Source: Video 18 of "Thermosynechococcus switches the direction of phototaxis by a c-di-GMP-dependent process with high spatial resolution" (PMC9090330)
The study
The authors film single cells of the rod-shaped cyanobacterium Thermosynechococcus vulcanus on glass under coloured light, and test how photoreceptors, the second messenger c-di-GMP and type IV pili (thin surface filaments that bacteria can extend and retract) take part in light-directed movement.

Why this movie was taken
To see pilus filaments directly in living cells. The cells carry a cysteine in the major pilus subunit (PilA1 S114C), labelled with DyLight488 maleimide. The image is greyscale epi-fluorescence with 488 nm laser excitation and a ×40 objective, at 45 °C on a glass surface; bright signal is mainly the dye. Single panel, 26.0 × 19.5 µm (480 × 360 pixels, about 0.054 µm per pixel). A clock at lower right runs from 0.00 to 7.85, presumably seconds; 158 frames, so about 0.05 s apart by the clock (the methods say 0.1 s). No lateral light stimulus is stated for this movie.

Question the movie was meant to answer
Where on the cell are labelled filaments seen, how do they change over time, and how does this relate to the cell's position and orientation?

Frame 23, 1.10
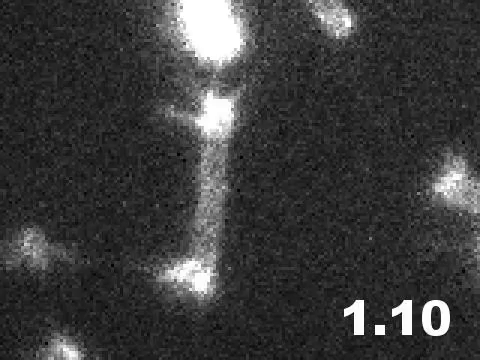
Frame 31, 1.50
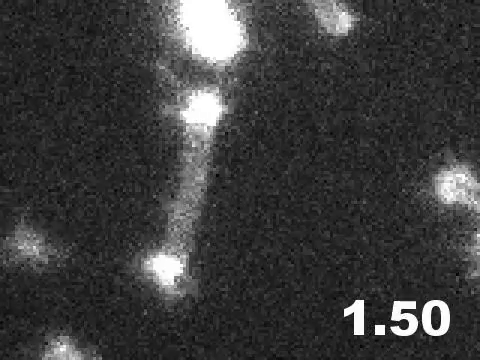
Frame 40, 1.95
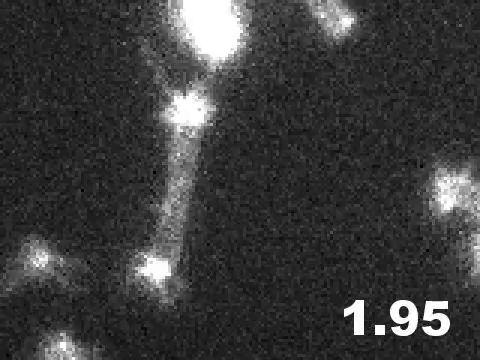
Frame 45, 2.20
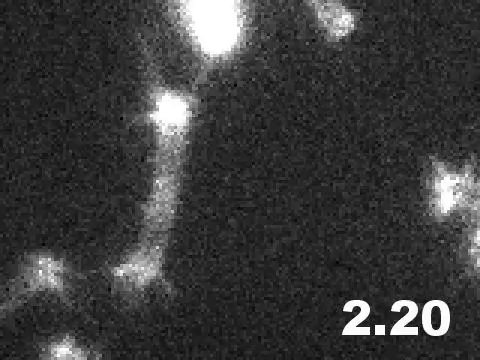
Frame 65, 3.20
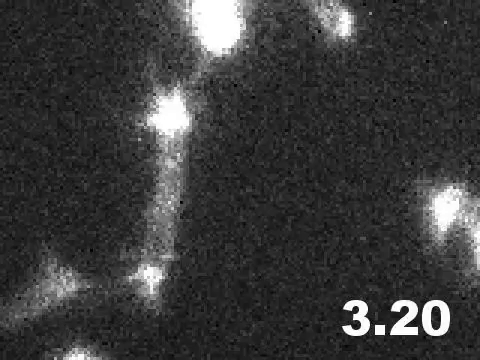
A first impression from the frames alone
The two poles step unequally and take turns, so the rod rocks as it walks sideways. Seen: the fainter pole lunges by 1.50, the brighter pole alone advances near 3.85, the fainter surges by 4.40, the brighter catches up by 4.75, and the fainter steps alone at 7.85. Tilt swings between roughly 0° and 13°. Inference: each pole has its own pilus team, and the teams are coupled only through the flexible body. The alternation could be chance, or one pole's step could load and release the other through body bending. The second case would be a mechanical walking rhythm that needs no signalling.

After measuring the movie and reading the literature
Unequal pole steps are real; turn-taking is not
A rod-shaped cyanobacterium moving sideways is pulled unequally at its two ends so that its tilt swings, but in four of four tracked cells the ends do not alternate more than chance, and the paper already plots separate tracks of both ends for another cell.

The idea that the two ends take turns did not survive. A rod lying across its direction of travel is pulled by pili from both ends, and if the ends pull unequally the rod must swing. I tested unequal pulling and turn-taking separately.

Unequal steps are real. I followed the pole centroids and, because labelled filaments could pull those, also the body midline. All five steps listed by the first reader are there: for example the top pole advanced 1.0 µm while the bottom moved 0.1 µm (3.20-3.85 s), and then the bottom 1.4 against 0.4 µm (by 4.40 s). Tilt ranged from about 0° to 14°. Drift is too small to explain this.

Turn-taking is not supported in any of four cells. Here the dominant pole switched 9 of 15 times, against 8 for shuffled steps; other bin widths agree, the lowest of ten p values being 0.07. The test finds planted strict alternation in 69-99% of runs at bins of 0.25-0.5 s. Tilt reversed about as often as in shuffled data. The cells of Videos 16 and 13 are also at chance, and in Video 20 one pole keeps the lead, with fewer switches than chance. Pole velocities rise and fall together in three of the four cells, weakly in Video 16. Weak or irregular coupling in one 8 s movie could be missed.

A mechanical version also fails its count. At about 4.05 s the top end sprang back and the bottom end then surged, like release jumps known from Pseudomonas. But only one of three slip-backs was followed by a surge, and none of one in Video 16; after the other slips the other end went backward. Bending did not predict the next step.

The cell is also not free. A filament joins its top pole to a stationary aggregate until about 5.3 s, and unequal steps were largest then. They occurred before that too, and in the isolated cells of Videos 16 and 20.

The paper describes pili on the front side of both poles in this movie and in Figure 6A draws separate tracks of both poles of another pivoting cell, without analysing coordination. A 2025 review has both poles acting simultaneously. The best reading is two pilus groups with a shared direction and uneven attachment and release; that pili cause each step is inferred, since filaments were not scored against steps.

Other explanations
1. Mechanical rhythm or release coupling. For: 1 event, at 3.95-4.40 s, when the top end slipped back (0.46 µm from 4.0 to 4.1 s, bottom still) and the bottom end then ran 1.25 µm. Against: it was 1 of 3 slip-backs in this movie; after the other two (2.3 and 2.8 s) the other end moved backward, 4th-7th percentile; in Video 16, 0 of 1. Bending does not predict the next differential step (r=0.07-0.08, p=0.8); tilt gives r=0.36-0.54, p=0.10-0.13, no more than shuffled increments produce (-0.34 vs null -0.38 in a check, opposite sign convention). About 3%.
2. Tethers and neighbours cause most unequal steps. For: larger unequal steps while tethered and smaller after; the 4.05 s recoil is towards the aggregate. Against: unequal steps also at 1.0-1.6 s, and in Videos 16 and 20 where the cell is isolated. About 14% as the main cause.
3. Filament-biased centroids. Against: body midline reproduces steps and tilt. About 2%.
4. Stage drift. Against: during the recoil the aggregate moved 0.3 px and the top-right cell about 1 px. About 1%.

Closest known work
PMC9090330 (source, opened): nearest. Same movie; Fig 6A already draws separate pole tracks of a pivoting sideways cell. Left over: only the negative result that step order is not alternating.
PMC12288463 (opened): 2025 review; sideways motion uses pili extended from both poles simultaneously in T. vulcanus and S. elongatus PCC 7942; no turn-taking in the passages read.
PMC4263163 (opened): leading and trailing poles of P. aeruginosa tracked separately, slow pulls versus fast slingshots; same kind of unequal pole motion, different organism, surface crawling rather than sideways motion.
PMC5385500 (opened): multi-pilus model with tug-of-war and slingshot on release; not two-pole sideways motion.
PMC11125545 (opened): 3D twitching model for P. aeruginosa; no sideways motion in the passages read.
PMC3150923 (original slingshot paper) and PMC10807798 (PCC 7942): tried, not in the open collection, not read.

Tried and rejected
Alternation tests with planted controls. Tilt-reversal counts: the version in a check had a coding fault (all zeros); only a check, sanity-checked on a sine, is used. Bend and tilt as predictors. Slip-then-surge count: 1 of 3 and 0 of 1. A bottom-leads-top lag of 0.05-0.3 s: in pole centroids, but body tracks peak at zero lag, so not claimed; Video 16 shows a broad peak with top about 1.5 s later (r=0.58), not tested further. Video 20 edge tracks rest on pole clouds under TIRF and have jumps at the ends, so only 0.6-6.5 s was tested. Video 13 lengths not used (stated area does not match frame shape); angles and step order only. Not runnable here: laser removal of pili at one pole, tracking of many isolated cells.

